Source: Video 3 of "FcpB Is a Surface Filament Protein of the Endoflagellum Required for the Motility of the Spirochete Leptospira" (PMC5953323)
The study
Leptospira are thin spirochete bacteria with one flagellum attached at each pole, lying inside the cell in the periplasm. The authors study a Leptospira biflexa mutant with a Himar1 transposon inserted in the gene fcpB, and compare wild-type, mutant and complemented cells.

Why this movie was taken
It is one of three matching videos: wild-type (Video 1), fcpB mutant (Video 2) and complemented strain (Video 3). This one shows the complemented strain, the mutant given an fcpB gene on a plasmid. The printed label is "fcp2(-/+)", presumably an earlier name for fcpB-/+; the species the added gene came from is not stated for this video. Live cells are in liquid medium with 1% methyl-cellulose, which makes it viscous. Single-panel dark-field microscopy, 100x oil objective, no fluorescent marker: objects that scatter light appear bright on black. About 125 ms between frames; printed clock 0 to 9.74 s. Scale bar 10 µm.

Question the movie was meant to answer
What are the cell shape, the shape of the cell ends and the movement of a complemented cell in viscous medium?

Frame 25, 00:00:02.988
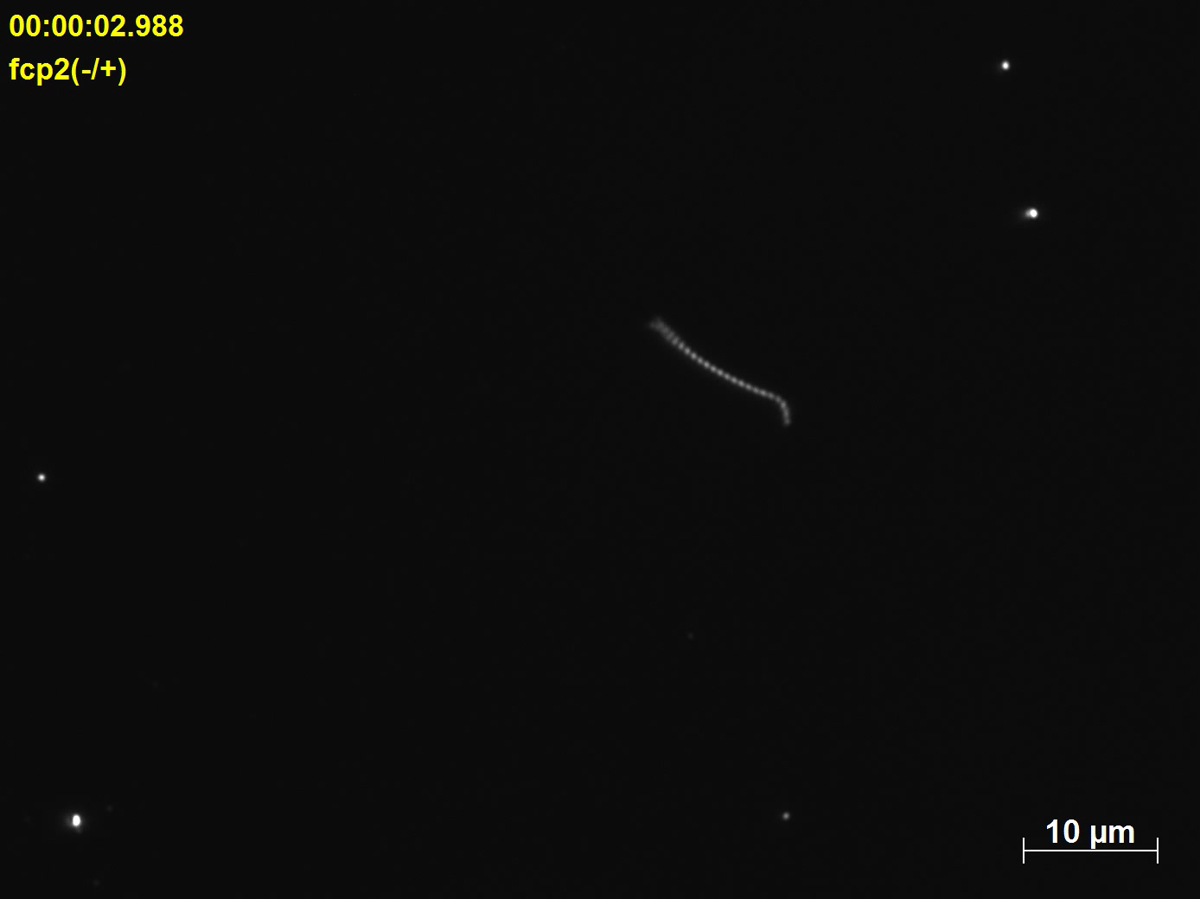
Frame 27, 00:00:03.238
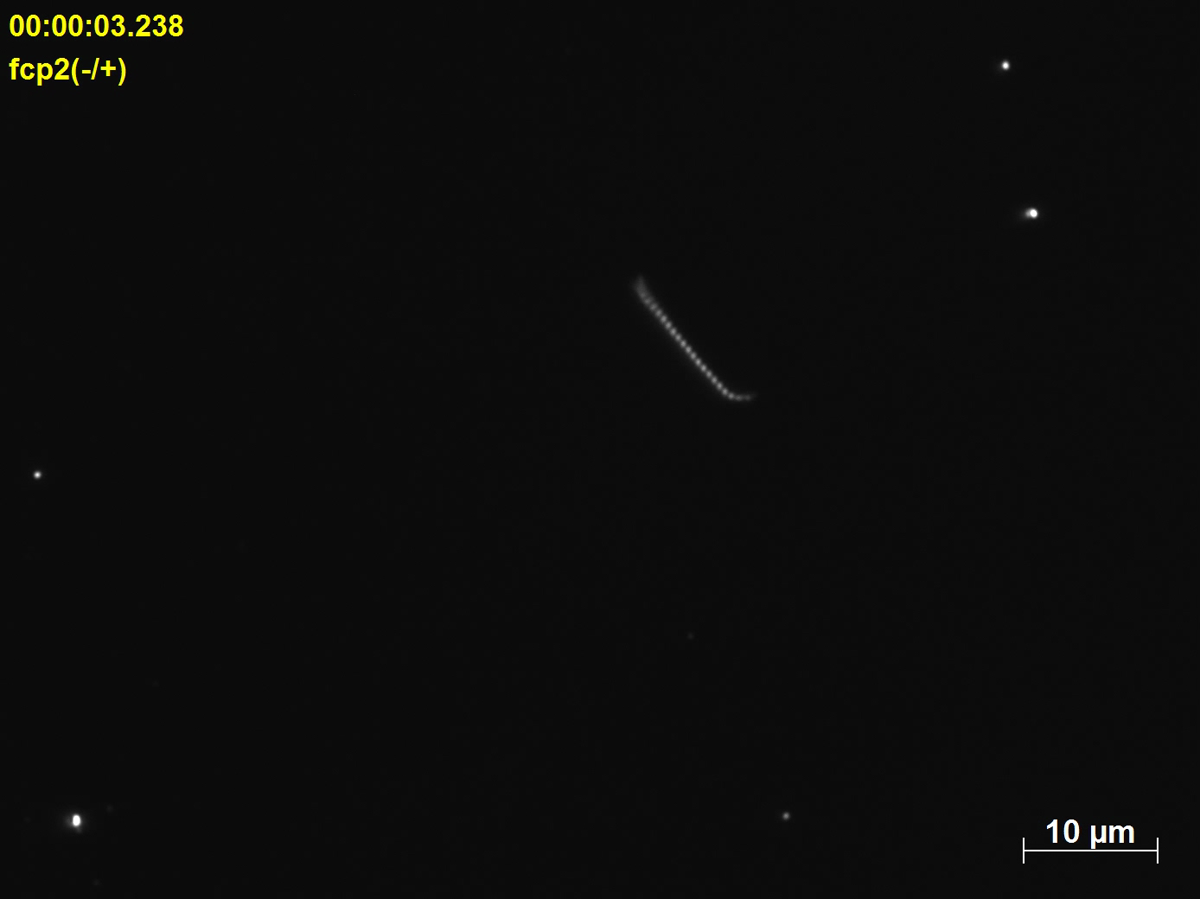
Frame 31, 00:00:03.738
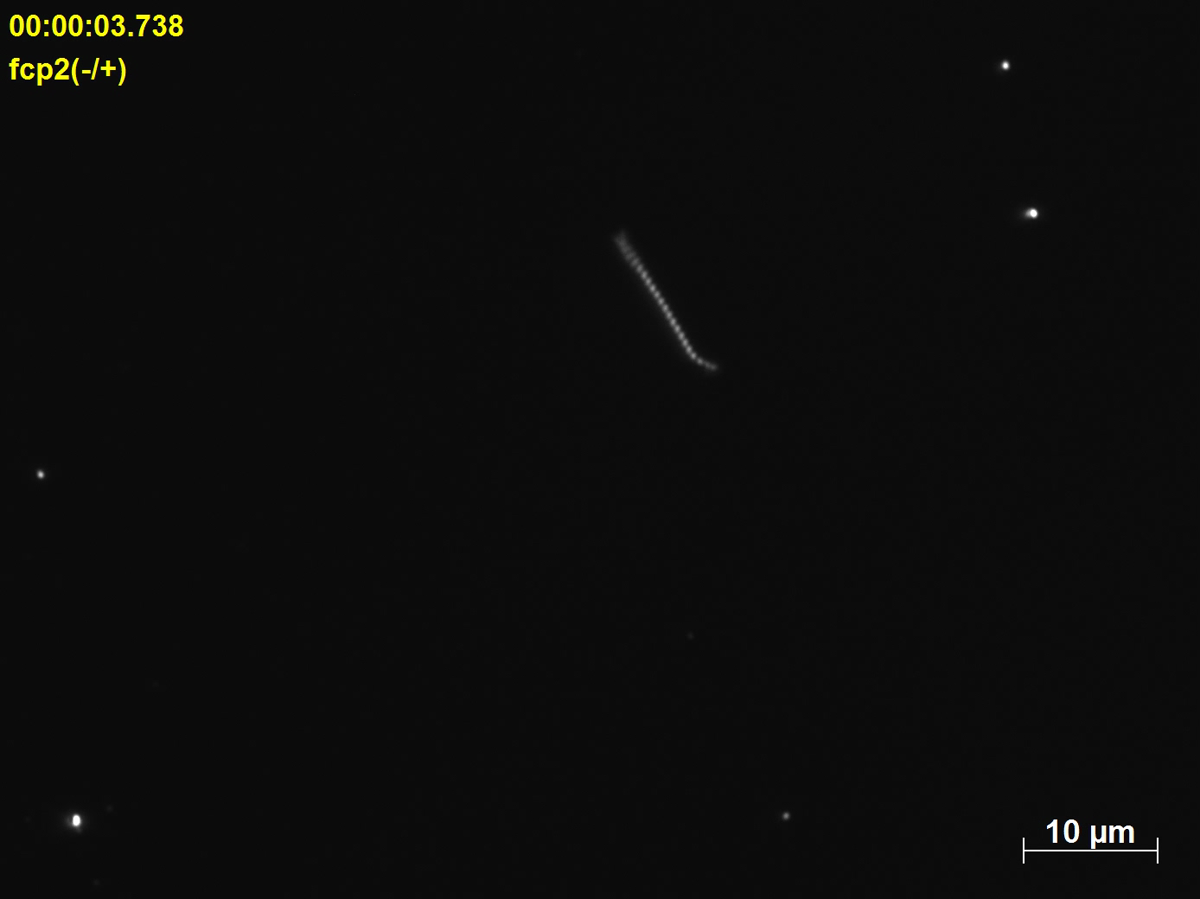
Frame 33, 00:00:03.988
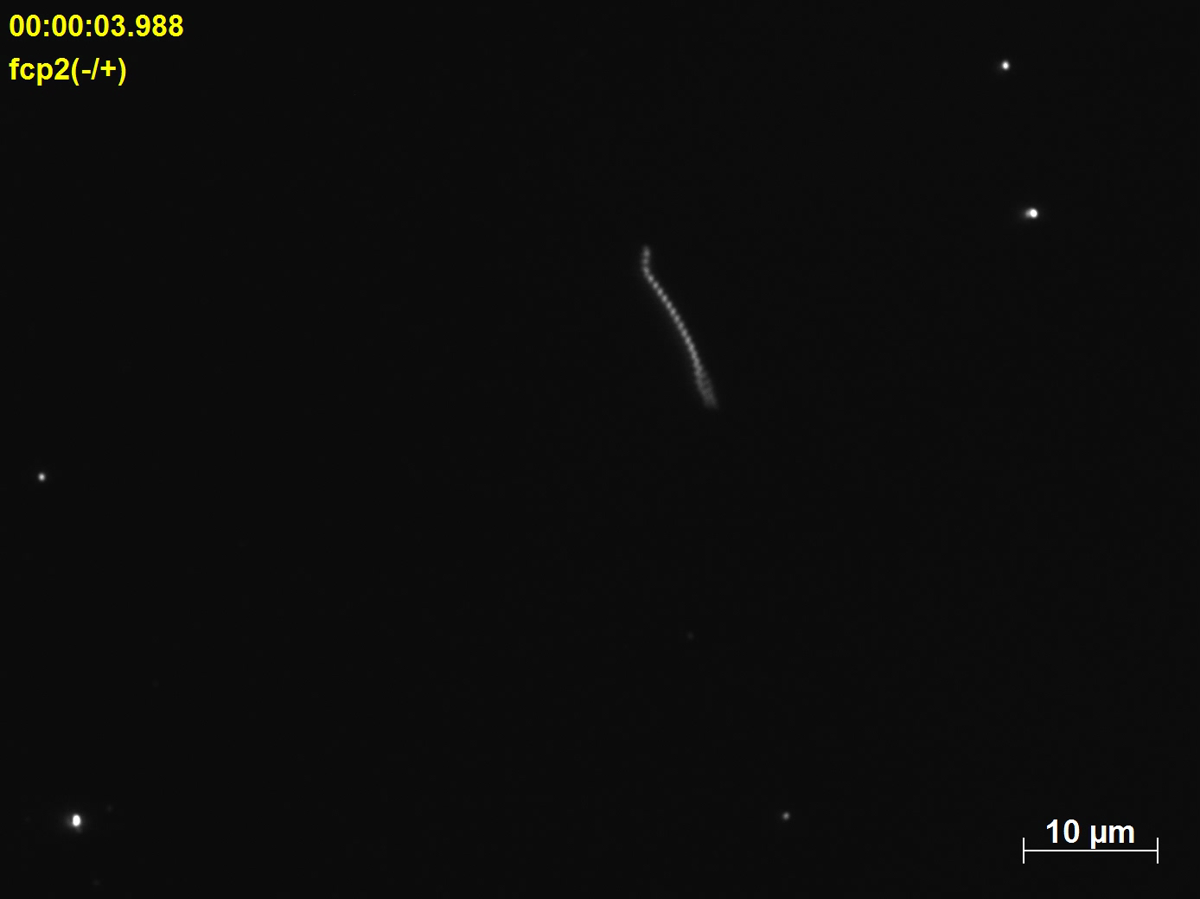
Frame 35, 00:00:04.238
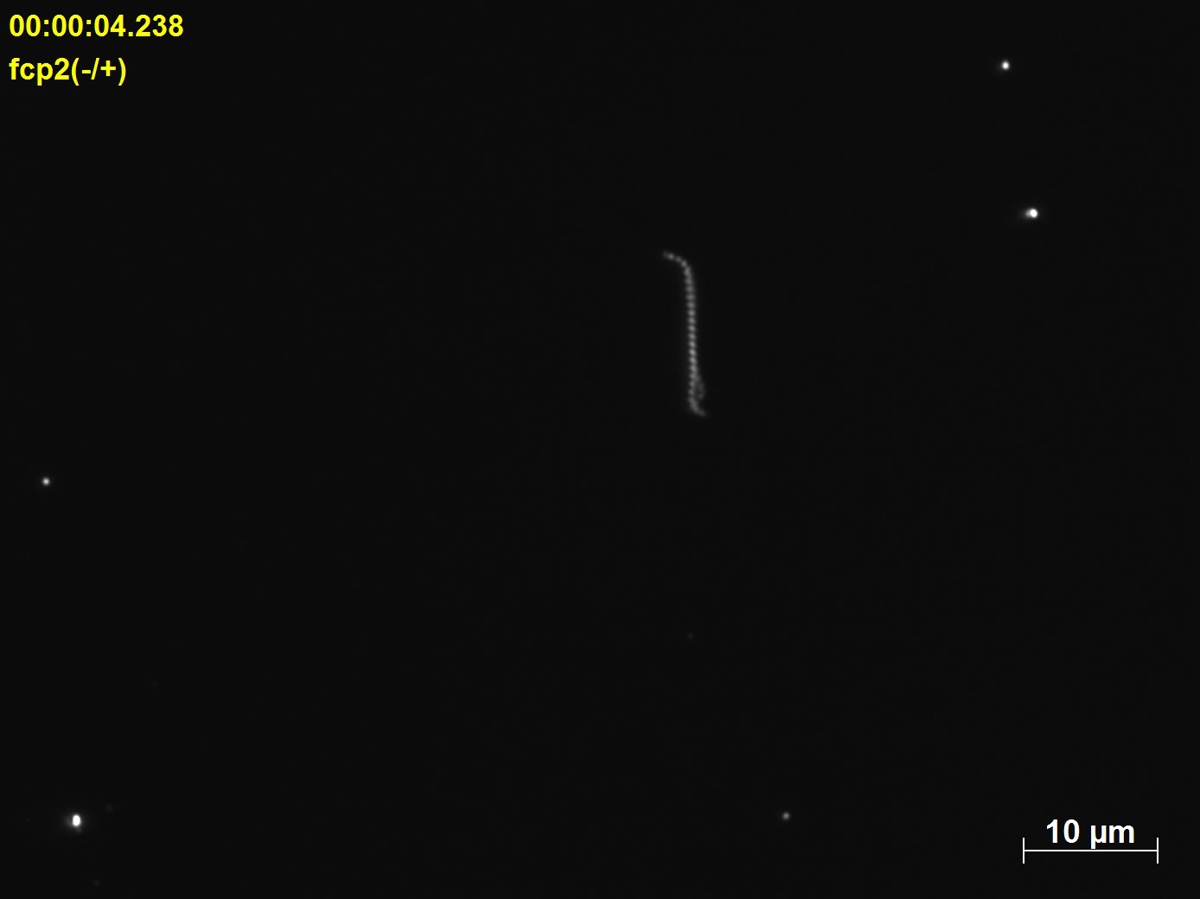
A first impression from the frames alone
The cell makes a nearly one-way half turn in the image plane through several swimming reversals, so its poles exchange places with little net travel. Seen: up to about 2.5 s the axis only wobbles. From about 2.7 to 8 s it turns mostly in one sense (clockwise as displayed) by roughly 180 degrees. This continues across the reversals near 3.9, 5.4 and 6.5-7.1 s and across hook-hook stalls. Random kicks on bent ends should push the axis both ways. Inference: when both end shapes swap, the reversed swimmer is not a time-reversed copy. It is the same spiral-first, hook-last swimmer turned by 180 degrees in the plane. A yaw torque from a nearby wall acting on oppositely rotating body and ends would then keep its sense across reversals and add up, whereas a bacterium that simply backs up would unwind its turn. Reversal would then work as turning on the spot. The earlier notes record the turn but not why its sense should survive reversals. One cell could still show this by chance or because of local flow, and the axis swings partly back around 8.2-8.6 s.

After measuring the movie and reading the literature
Spiral bacterium turns one way despite reversing direction
One Leptospira cell that kept reversing its swimming direction turned clockwise in 17 of its 19 short runs, whichever end was leading, and not while stalled, so in ten seconds it went nowhere but its two ends swapped places; why it does so was not tested.

The cause of this turn cannot be tested with the available movies: no height above glass was recorded, only one complemented cell is shown, and neither of the other two cells repeats it. What can be measured is the motion itself.

A Leptospira cell swims with a spiral end in front and a hook end behind, and reverses by exchanging the shapes. In Video 3 the cell's axis turns 182 degrees clockwise between frames 24 and 65 while its measured length stays constant, so the turn lies in the image plane. It covers 36 um of path in that interval and moves 4.4 um net; over the whole movie it moves 0.5 um.

The rule is sharper than the first reader described. The cell turned clockwise in 17 of 19 runs: 10 of 10 toward one pole and 7 of 9 toward the other. About 100 degrees accumulated in one direction and 89 in the other. Turning rate rises with unsigned speed (rho 0.60), and does so before, during and after the main turn. It does not continue through stalls, where only 3 of 9 are clockwise. Varying the speed cut keeps the result, though at the lowest cut it weakens to 6 of 10 toward one pole.

A cell backing up along a bend would unwind, so that account fails for this cell. Shear should also turn a stalled cell. Chance remains possible: a conservative block test gives p up to 0.02. Body bending explains about a quarter of the turn.

My best inference, about even odds, is a yaw from nearby glass acting on the counter-rotating body and ends. Motionless objects in similar focus weakly suggest glass nearby. Against it, Methods put the focus 5-10 um below the coverslip, body sharpness does not predict turning, the wild-type cell swims 28 um almost straight, and the mutant reverses with little turning, its small turns tending to flip with direction.

The source paper reports velocities, end shapes and agar spread, not turning sense. The nearest paper opened shows H. pylori circling near glass with the sense flipping on reversal; a model shows two-flagellum swimmers circling either way. Leptospira papers opened treat reversal as back-and-forth motion. What is left as new is one cell whose turning sense survives reversal. Many reversing cells near each glass surface, where the sense should be opposite, and far from both, would decide it.

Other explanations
1. Random reorientation at end-shape switches, one-way by chance (about 25%). For: one cell, window chosen after viewing, long-block p 0.02, two opposing runs, no repeat in 2 other cells. Against: 17/19 runs share a sense, and the speed link holds in all three time windows. Needs more cells; not available.

2. Individual body asymmetry, or contact with glass or polymer structure (about 17%). For: the cell stays in one small area, and leptospires crawl on surfaces. Against: the centre shuttles up to 8 um with no fixed pivot and mean sideways slip is 0.04 um/s; a fixed bend followed like a rail would unwind on backing up, and this turn does not.

3. Local flow or shear (about 5%). For: no bead lies beside the cell, so the needed test cannot be run. Against: the one distant mobile particle shows no steady drift (SD 2.1 and 2.7 px), and flow should also turn the cell in stalls, where only 3/9 are clockwise.

4. Segmentation, pole swap or tilt artefact (about 3%). Against: constant length and agreement of two axis estimates; turn plain by eye.

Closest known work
Nearest: PMC7834020 (passages opened): Helicobacter pylori circles near glass, and circle sense flips between pusher and puller modes. Same: wall yaw from counter-rotating parts. Differs: unipolar, sense flips on reversal; here it is kept. What is left as new is only that, in one bipolar spirochete, turning sense survives reversal.

PMC6356978 (passages opened): model of two-flagellum swimmers at a wall, circling either way by geometry. Differs: theory, external flagella, no reversals in passages read.

PMC7434897 (passages opened): Leptospira reversals at a gel border; displacement and frequency, no turning sense.

PMC8837006 (passages opened): Leptospira review; end shapes swap on reversal, viscosity raises reversal frequency and limits net travel.

PMC7419657 (passages opened): crawling and reversals judged by MSD.

PMC6158295 (passages opened): bipolar H. suis modes and reorientation angles; no signed turn across reversals in passages seen.

PMC13144727 (passages opened): Leptospira sheath mutants; no turning sense in passages seen.

All ten searches were used; older paywalled spirochete work could not be checked.

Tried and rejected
Temporal-median background erased part of the cell; replaced by a low percentile. Constant turning during stalls: rejected. Body curvature as whole cause: rejected, about a quarter of the turn. Dependence on the speed cut: tested at 1-4 um/s, sense kept but weaker toward one pole at low cuts. Body sharpness as a height proxy: no link in this cell (rho -0.21, p 0.11); in the wild type rho 0.40, p 0.03, in the mutant -0.10, p 0.63; it does not support the wall. Bulk flow: no drift seen, but no bead beside the cell. Comparing sense with Fig. 4D: abandoned, recordings flipped. Predicting absolute sense from body handedness: not possible, wall side and mirroring unknown.

